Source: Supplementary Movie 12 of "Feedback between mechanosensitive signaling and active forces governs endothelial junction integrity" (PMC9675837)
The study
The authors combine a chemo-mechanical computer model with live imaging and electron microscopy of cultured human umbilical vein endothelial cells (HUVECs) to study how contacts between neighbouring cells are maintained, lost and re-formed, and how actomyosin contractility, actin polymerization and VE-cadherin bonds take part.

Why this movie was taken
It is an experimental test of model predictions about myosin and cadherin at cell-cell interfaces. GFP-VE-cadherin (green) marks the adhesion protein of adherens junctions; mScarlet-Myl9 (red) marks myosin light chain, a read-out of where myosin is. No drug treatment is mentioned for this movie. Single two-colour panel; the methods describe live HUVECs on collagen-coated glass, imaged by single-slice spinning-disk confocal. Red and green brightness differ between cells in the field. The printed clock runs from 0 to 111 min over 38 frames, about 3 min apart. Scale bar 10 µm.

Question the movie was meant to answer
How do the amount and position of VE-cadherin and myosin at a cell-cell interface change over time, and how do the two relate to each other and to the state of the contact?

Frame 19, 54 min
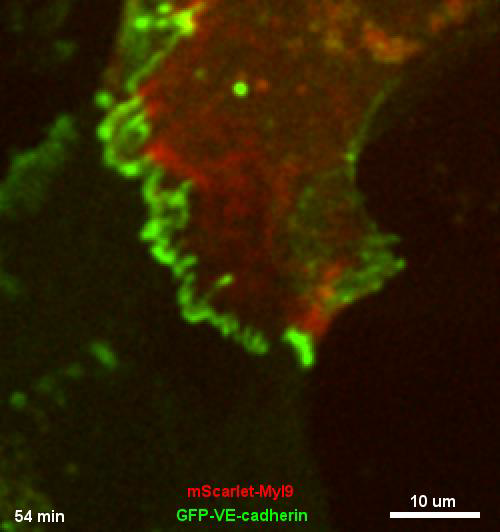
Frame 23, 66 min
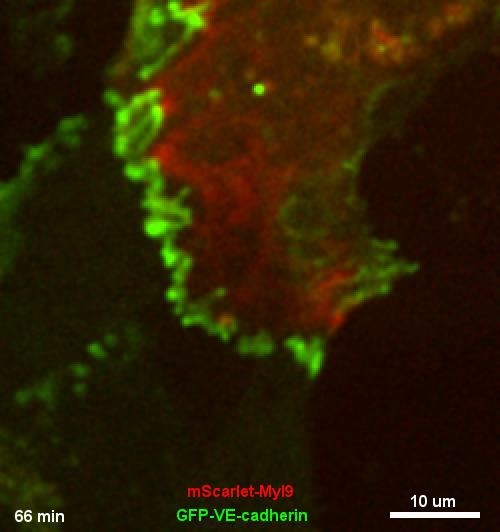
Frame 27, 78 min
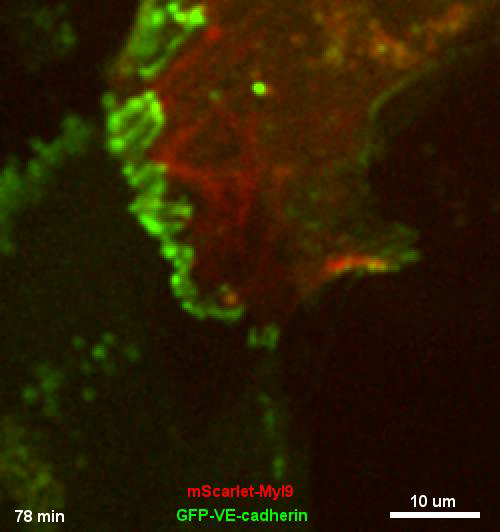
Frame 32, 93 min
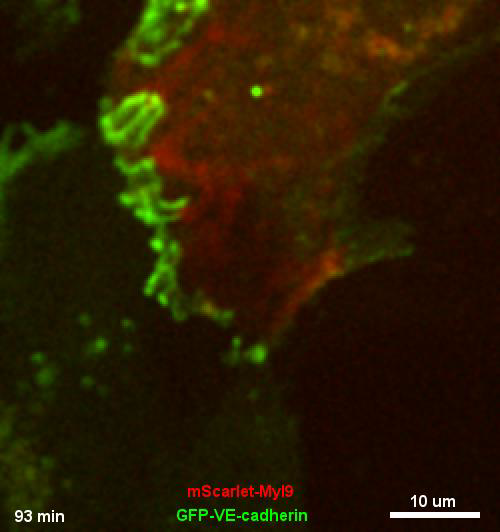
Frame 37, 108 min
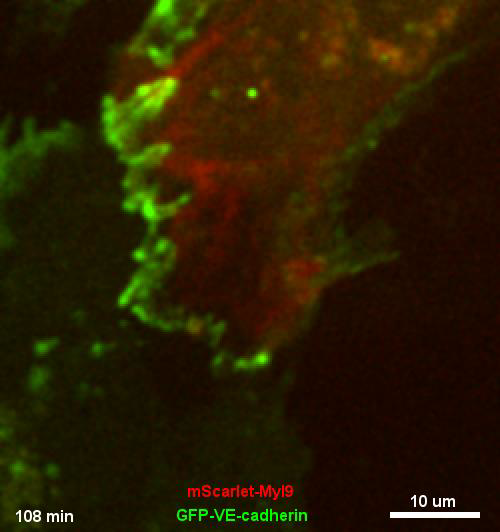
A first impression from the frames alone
The weak, Myl9-poor cadherin fragment survives the rupture almost without moving, while the dense plaque fails. Seen: at 54-57 min the stretch away from Myl9 is dim and finely ridged, while the plaque against the Myl9 wedge is the brightest cadherin in the lower contact. The dim stretch becomes the isolated patch by about 66 min. Between 75 and 78 min the plaque disappears and both cell edges recoil by micrometres, yet the adjacent patch shifts by less than about 1 µm. It then brightens and becomes the end of the new edge arc. Inference: the patch was either mechanically shielded (slack, folded membrane) or anchored to the substrate, while the plaque carried the load. Cadherin density may then report load rather than strength, and reserve membrane may protect a contact. This is one event, and the plaque had been dimming before it broke.

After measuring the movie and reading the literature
Outer junction plaque breaks, inner patch stays attached
In the one tear in this movie, the outer end of a junction between two blood-vessel cells gave way and a neighbouring adhesion patch stayed attached, but by the last frame before the tear the outer end had faded to almost the same brightness as the patch, so the movie cannot show that bright junctions fail and dim ones survive.

No force, substrate marker or second rupture is available, so cause cannot be tested; all of this rests on one event in one movie.

What is seen: at 54 min the outer plaque is much brighter than the stretch inward of it (166, clipped, against 101) and touches a Myl9-rich wedge. The inner stretch becomes a separate patch by 63-66 min. Between 75 and 78 min the plaque is lost, the upper edge withdraws 4.6 µm, and the patch remains. It is the same patch: match 0.89, against 0.62 and 0.39 for plaque pieces. It then brightens and ends the new edge.

Two measurements limit the claim. By 75 min the plaque had fragmented and faded to 99 against 92 for the patch, with equal Myl9 next to their edges, although more remained farther out on the plaque side and the plaque still held more cadherin in total. A dense plaque failing beside a dim survivor is therefore true of 54 min, not of the last frame before the break. And the patch was not still: it moved about 0.95 µm, the largest step of its track, with the adjoining contact moving 1.3 µm. It did move far less than the upper free edge.

The patch also dimmed by 42%, but the nearby contact dimmed by 24% and recovered, so local focus may contribute and I draw no load argument from it.

The best account, inferred, is position: the end beside a free edge and contractile wedge is more loaded than a point farther in. The recoil fits load on the plaque side. The source's own model predicts bond force falling with distance from a vertex and, before rupture, more cadherin at the vertex than 2 µm away. That is close to the first reader's 'density reports load', so this part is not new. The model is for vertices, and its point 2 µm away also loses cadherin, so the fit is incomplete. Disassembly before rupture remains a serious rival. Shielding by folds and anchoring to the substrate are neither shown nor excluded.

The other movies do not decide it. In Movie 1 future gaps tended to be dimmer beforehand, opposite to 'dense fails', but not significantly. None of the four opened movies has Myl9.

Fig. S6 shows this cell, with the patch unmarked. Short-lived discontinuous endothelial adhesions are known, and bridges after rupture are in the source. What is left is one untracked detail of a familiar process.

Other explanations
1. Plaque disassembled or was endocytosed first, and the break followed. For: summed green nearly halved before rupture. Against: 50k remained at 75 min; puncta appeared in the lower cell (0 to 9.1k) and green at the upper tip rose (29k to 44k) at 78 min, which suggests that some was torn away, though folding could also raise the tip. About 12%.

2. Slack or folded membrane shields the patch. For: ridged look at 54-60 min; moved less than the upper free edge. Against: moved nearly as much as the neighbouring contact tip (0.95 vs 1.3 µm); the plaque was also ridged by 75 min. Slack cannot be measured here. About 10%.

3. Substrate anchoring. For: the patch returned after the recoil. Against: about 0.95 µm displacement; no marker. About 7%.

4. Patch is relocated plaque or new cadherin. Against: template match. Later addition after 78 min is likely. About 4% for identity.

5. Artefact. Drift and global brightness are small; local focus affects the 78 min intensity, not the survival. About 2%.

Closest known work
Nearest: PMC9675837 (source, opened: passages, SI, Figs 1, 3, 4, S6). Same: plaque rise, thinning and failure in this cell; model with higher cadherin and higher force at the vertex; bridges after rupture. Left over: this particular inner patch staying, moving about 1 µm and brightening, once.

PMC2845098 (opened, passages): HUVEC discontinuous adherens junctions attached to stress-fibre ends come and go within minutes. Differs: no comparison of surviving and failing segments.

PMC4947187 (opened, passages): focal adherens junctions move toward the more strongly pulling cell, with polarised turnover. Similar direction of motion; no end rupture.

PMC7815704 (opened, passages; review): low local VE-cadherin triggers lamellipodia that make new adhesions; could explain re-brightening, not tested.

PMC10870174 (opened, passages): contact-mechanics model of endothelial gaps; model only.

PMC3946293 (abstract only): VE-cadherin trans-endocytosis; possible fate of the lower-cell puncta, not tested.

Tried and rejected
Withdrawn from my first report: (1) that a 42% patch loss shows it shared the load; the nearby contact fell 24% and recovered, so part may be focus or lifting. (2) That Movie 1 shows the opposite rule; the shift test is not significant. (3) That peeling from the outside was shown; all plaque pieces went in one interval.
Checked: were the cadherin-free stretches already open gaps before rupture? Green there was 27-34 against 7 in the bare field and 17-19 in the lower cell body, so no open gap is seen, though blur from the adjacent plaque raises it.
Set aside: threshold-only patch tracking, which split the patch; upper-edge readings at x=300-320 and lower-edge readings at y=365-380, contaminated by plaque or threads; lower-left drift window. Searches 25-27 and 30-33 gave no segment-survival study; a check was off topic.

